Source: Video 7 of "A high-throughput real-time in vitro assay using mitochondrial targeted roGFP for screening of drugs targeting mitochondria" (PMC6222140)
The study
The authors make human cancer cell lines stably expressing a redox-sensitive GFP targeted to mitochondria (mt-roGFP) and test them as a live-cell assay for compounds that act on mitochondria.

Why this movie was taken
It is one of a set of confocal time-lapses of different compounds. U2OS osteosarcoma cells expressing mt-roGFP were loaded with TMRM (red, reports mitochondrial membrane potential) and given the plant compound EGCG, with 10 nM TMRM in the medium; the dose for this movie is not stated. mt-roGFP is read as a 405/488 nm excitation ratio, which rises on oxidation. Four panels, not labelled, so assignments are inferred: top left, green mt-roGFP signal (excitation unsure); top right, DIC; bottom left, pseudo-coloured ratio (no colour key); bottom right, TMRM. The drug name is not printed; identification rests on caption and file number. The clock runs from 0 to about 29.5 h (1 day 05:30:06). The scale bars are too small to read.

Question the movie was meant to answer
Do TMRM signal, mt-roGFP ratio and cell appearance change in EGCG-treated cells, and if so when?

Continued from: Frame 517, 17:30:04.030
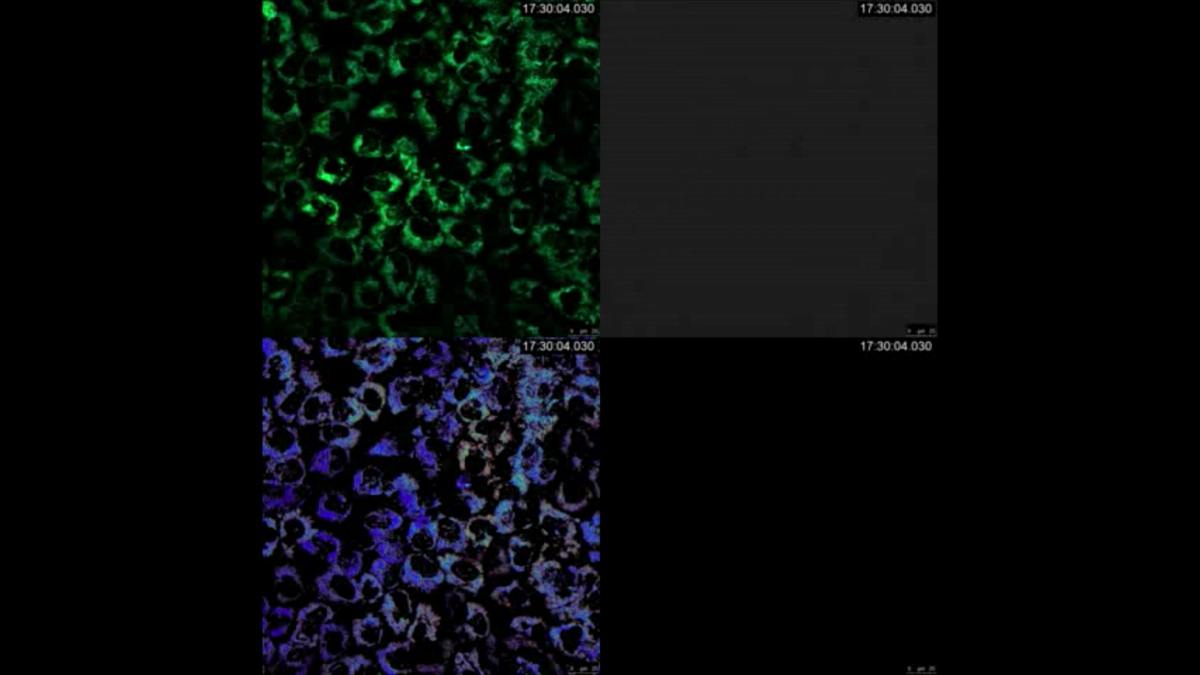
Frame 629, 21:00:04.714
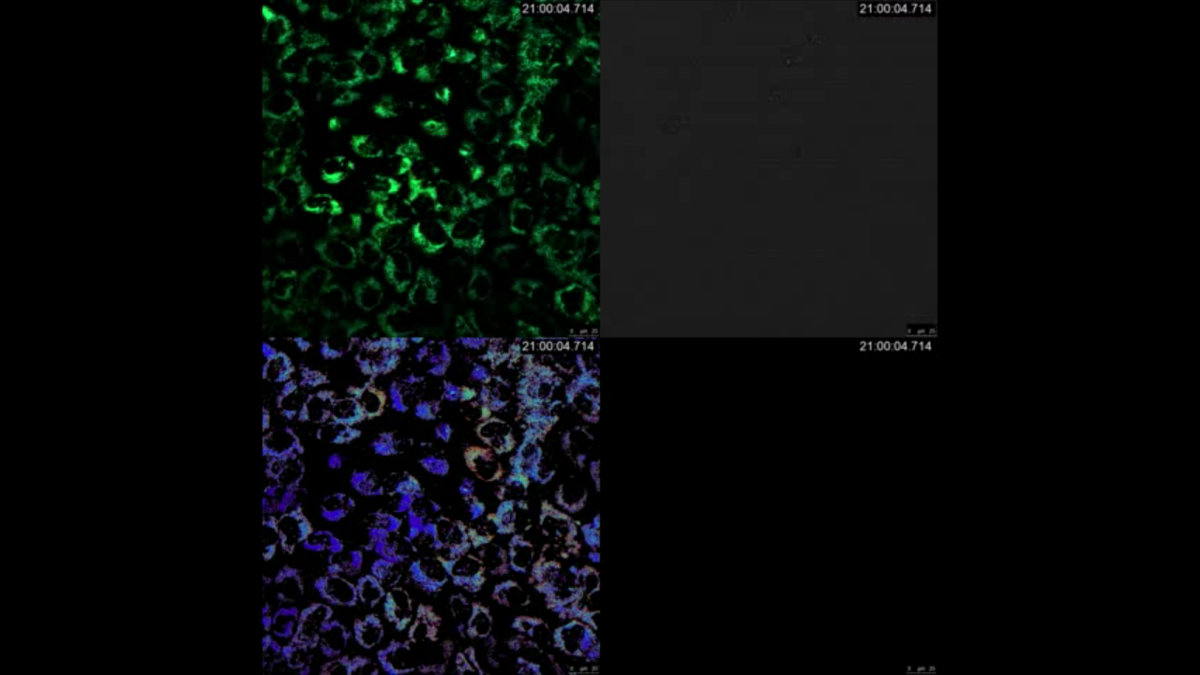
Death now appears to be spreading through the crowded half: several cells contract one after another and pull their mitochondria into small, bright mt-roGFP bodies, widening the gaps between them. One keeps a loose network until 19.5 hours, then collapses to a compact dot within about an hour; others compact by 21 hours, and the area occupied by mitochondria drops noticeably. Faint DIC marks at about five of these sites support real rounding, and without visible daughters, apoptosis is likelier than mitosis. In other work EGCG causes apoptosis in U2OS cells [PMC4300611]. The authors' resveratrol recording, imaged on the same half-hour schedule, shows no such wave, so imaging stress alone is less likely. Cells farther out keep open rings, so any EGCG toxicity is delayed and uneven, and crowding remains possible.

Redox diverges too. A mottled cell beside the column and another in the crowded half shift coherently toward the oxidised end while still ring-shaped, peaking near 21 hours. This is probably oxidation, though both are dim and the raw signal does not confirm it. Compacted cells mostly sit at the reduced end, so the two changes appear separable. TMRM stays undetectable.

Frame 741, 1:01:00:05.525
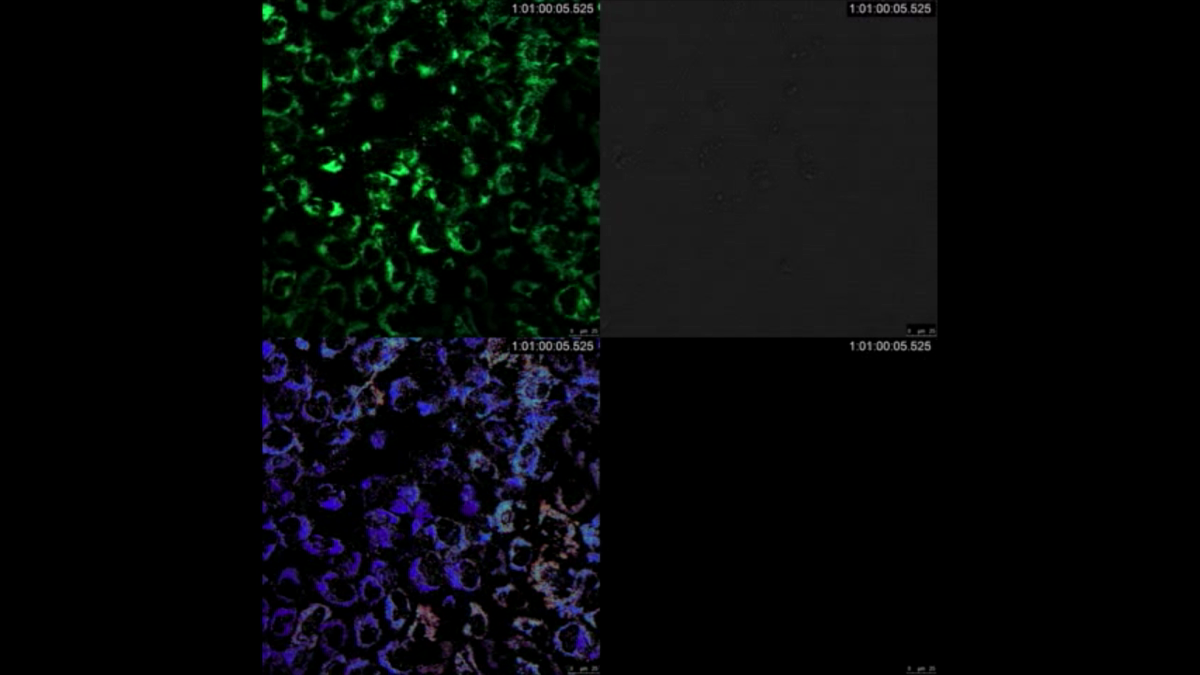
Cells in the crowded half continue to die, and what remains of some is now breaking up or leaving the focal plane. Several compact mt-roGFP bodies around the widening gap fade or disappear, one between 23.5 and 24.5 hours, leaving dim specks. More cells contract nearby, including a former ring that is now a dense clump, and DIC marks roughly double since 21 hours. This fits apoptosis with fragmentation and detachment, though the death pathway is untested.

Matrix redox shifts on a regional scale right behind the first wave of deaths. Mostly between 21.5 and 23 hours, still-extended cells in the crowded half and the mottled group move toward the reduced end, and the column follows more slowly. The mottled cells' raw two-excitation signal falls too. Surviving cells may be turning more reduced through induced glutathione synthesis or slower respiration; that is a guess, and uptake of coloured EGCG products could also lower the ratio. Some dim cells beyond the column instead drift toward oxidation.

The oxidised-looking cell beside the column largely reverts by 23 hours, then dims, so its change was transient. TMRM remains undetectable, so depolarisation cannot be placed relative to death.

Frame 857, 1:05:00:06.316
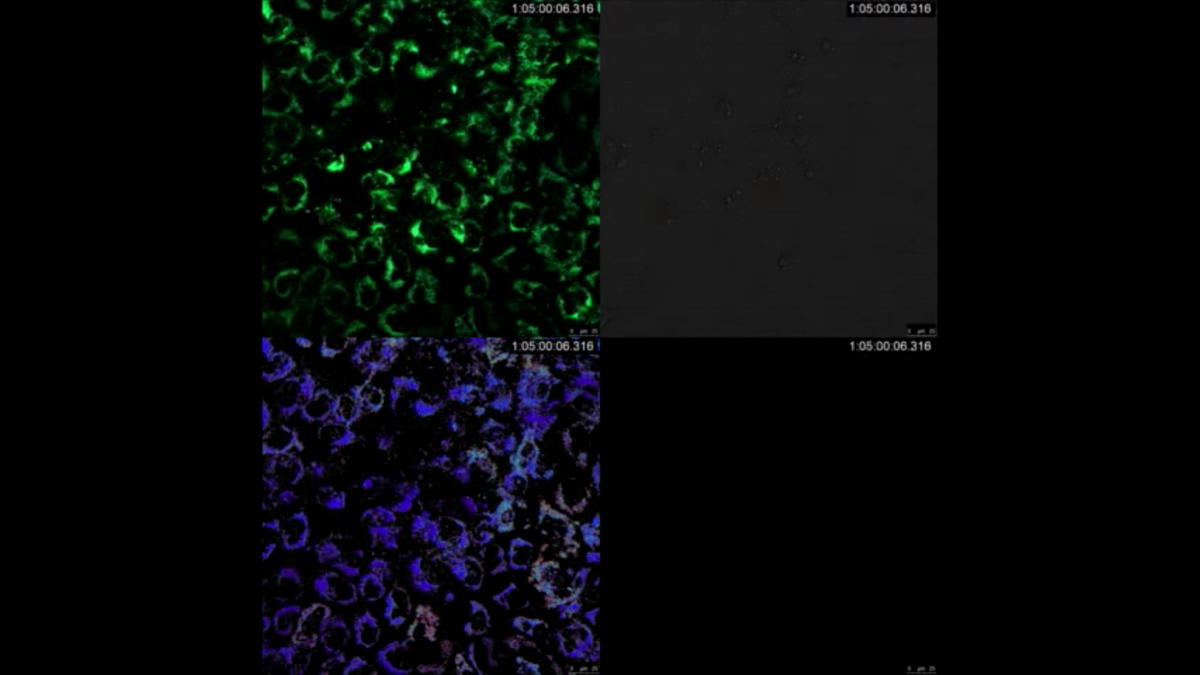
Cells in the crowded half keep dying singly, and one now shows most of the sequence. Its bright mitochondrial crescents draw into a small round mt-roGFP body at 26.5 to 27 hours, as a DIC mark appears there. Its ratio blips toward the oxidised end at that moment, in the raw signal as well, and is back by 27.5 hours; by 29 hours only dim, scattered signal remains. Contraction and break-up within about three hours fits apoptosis, though loss of focus or detachment could add to the fading. The field-wide area occupied by mitochondria no longer shrinks, so the main wave has slowed. Many neighbours keep open rings, and one near the gap's edge rebuilds a clear ring around its nucleus.

The reductive shift spreads. The upper part of the distinct column and cells in the sparser lower region move toward the compacted cells' ratio without contracting, so this shift does not require death; the column's raw signal falls in parallel. The lower column resists. In the authors' resveratrol recording, with similar loss of mt-roGFP brightness, the ratio moves the opposite way, so ordinary bleaching is a poor explanation. TMRM is still undetectable, so whether depolarisation precedes death remains unanswered.

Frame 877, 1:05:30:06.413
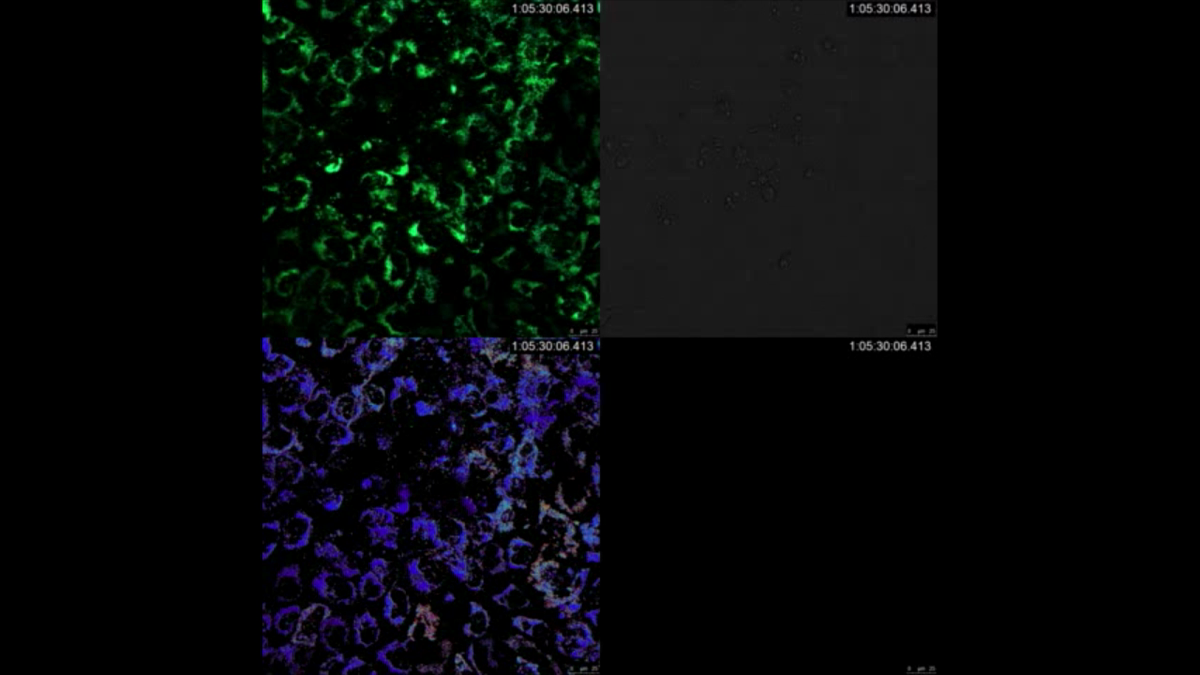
Cells in the crowded half are still dying one at a time as the recording ends. One beside the gap pulls its mitochondrial crescent into a smaller mt-roGFP body within this half hour, and DIC marks appear at that site, which supports real rounding and probably early apoptosis. Other marks emerge over granular or clumped cells nearby, but most were already visible at 28.5 hours before compression hid them, so they need not be new deaths. Another cell at the gap's edge loses part of the ring around its nucleus, so the rebuilt ring I took as recovery may not have been lasting.

Matrix redox shows no new shared shift: the lower column keeps its distinct ratio, most other survivors stay nearer the reduced end than at the start, and many cells still hold open rings. Transmitted light ends 63% below its first level, most of it lost before the deaths began. The overall response is therefore late and uneven, with redox drift partly separable from death. Without an untreated control, that cannot be assigned to EGCG, and undetectable TMRM leaves depolarisation untested.

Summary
U2OS cells keep matrix thiols reduced through glutathione and thioredoxin while respiration generates both membrane potential and peroxide. mt-roGFP reads that thiol balance, and EGCG could disturb it by scavenging radicals or by auto-oxidising to peroxide, which in other work takes minutes in medium [PMC9495782]. Transmitted light falls by nearly half before any cell dies, probably because the medium browns. Over the first 13.5 h the cells crawl and reshape their networks. The crowded half becomes slightly more reduced, the column beside the sparse region slightly more oxidised, and a small field-wide rise from about 9 to 13 h reverses. One cell contracts by 15 h. Between 19.5 and 21 h several more in the crowded half condense their mitochondria into compact bodies, and by 24.5 h some of these fade. A few ring-shaped cells look briefly oxidised near 21 h. From 21.5 to 23 h surviving neighbours turn toward the reduced end, and the upper column follows. Deaths, probably apoptotic, continue singly to 29.5 h and leave a debris-strewn gap, while many cells still hold open rings.

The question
The movie answers partly. Cell appearance changes: networks form clearer rings and crescents by 10.5 h without losing area, the first contraction appears by 15 h, and multiple contractions are clear at 21 h. The share of the field occupied by mitochondria falls from about 0.45 to 0.33, most steeply between 19 and 23 h, against a slow decline to 0.40 in the resveratrol recording. The mt-roGFP ratio shows only small regional and transient changes until 21 h, then shifts toward reduction in most of the field by 29.5 h. No key is printed, but the authors' CCCP/valinomycin and camptothecin recordings give the scale's direction. TMRM is not answered: apart from traces at time zero its panel is blank, as in the resveratrol recording, whereas camptothecin and staurosporine recordings show bright TMRM, so loss of potential cannot be detected or timed. Without an untreated control or stated dose, nothing can be firmly assigned to EGCG.

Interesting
First, transmitted light drops 63%, gradually except for one step at 14 h, while it stays within about 10% in the resveratrol, camptothecin and staurosporine recordings. Browning EGCG oxidation products would explain it, and would mean the cells spent most of the day in oxidised EGCG. I am sure of the drop, moderately sure of the cause; absorbance of cell-free EGCG medium, and catalase or fresh EGCG at each hour, would test it.

Second, the late redox shift runs toward reduction, opposite to camptothecin and staurosporine, where dying cells oxidise. Surviving cells show it too, so it does not require death. It could reflect induced glutathione or slowed respiration, or EGCG products absorbing the 405 nm excitation. I am fairly sure of the direction in the upper column and the cells beside it, where the raw signal agrees, and less so in compacted bodies; calibrating each cell with DTT and diamide, with a redox-insensitive mitochondrial GFP, would separate these.

Third, deaths cluster in the crowded half, and the reduced shift follows them within hours. Crowding, nutrient depletion or signals from dying neighbours could sensitise cells. I am fairly sure of the clustering within this field, unsure of the cause; varying density, adding catalase, and imaging untreated wells with a caspase reporter would help.

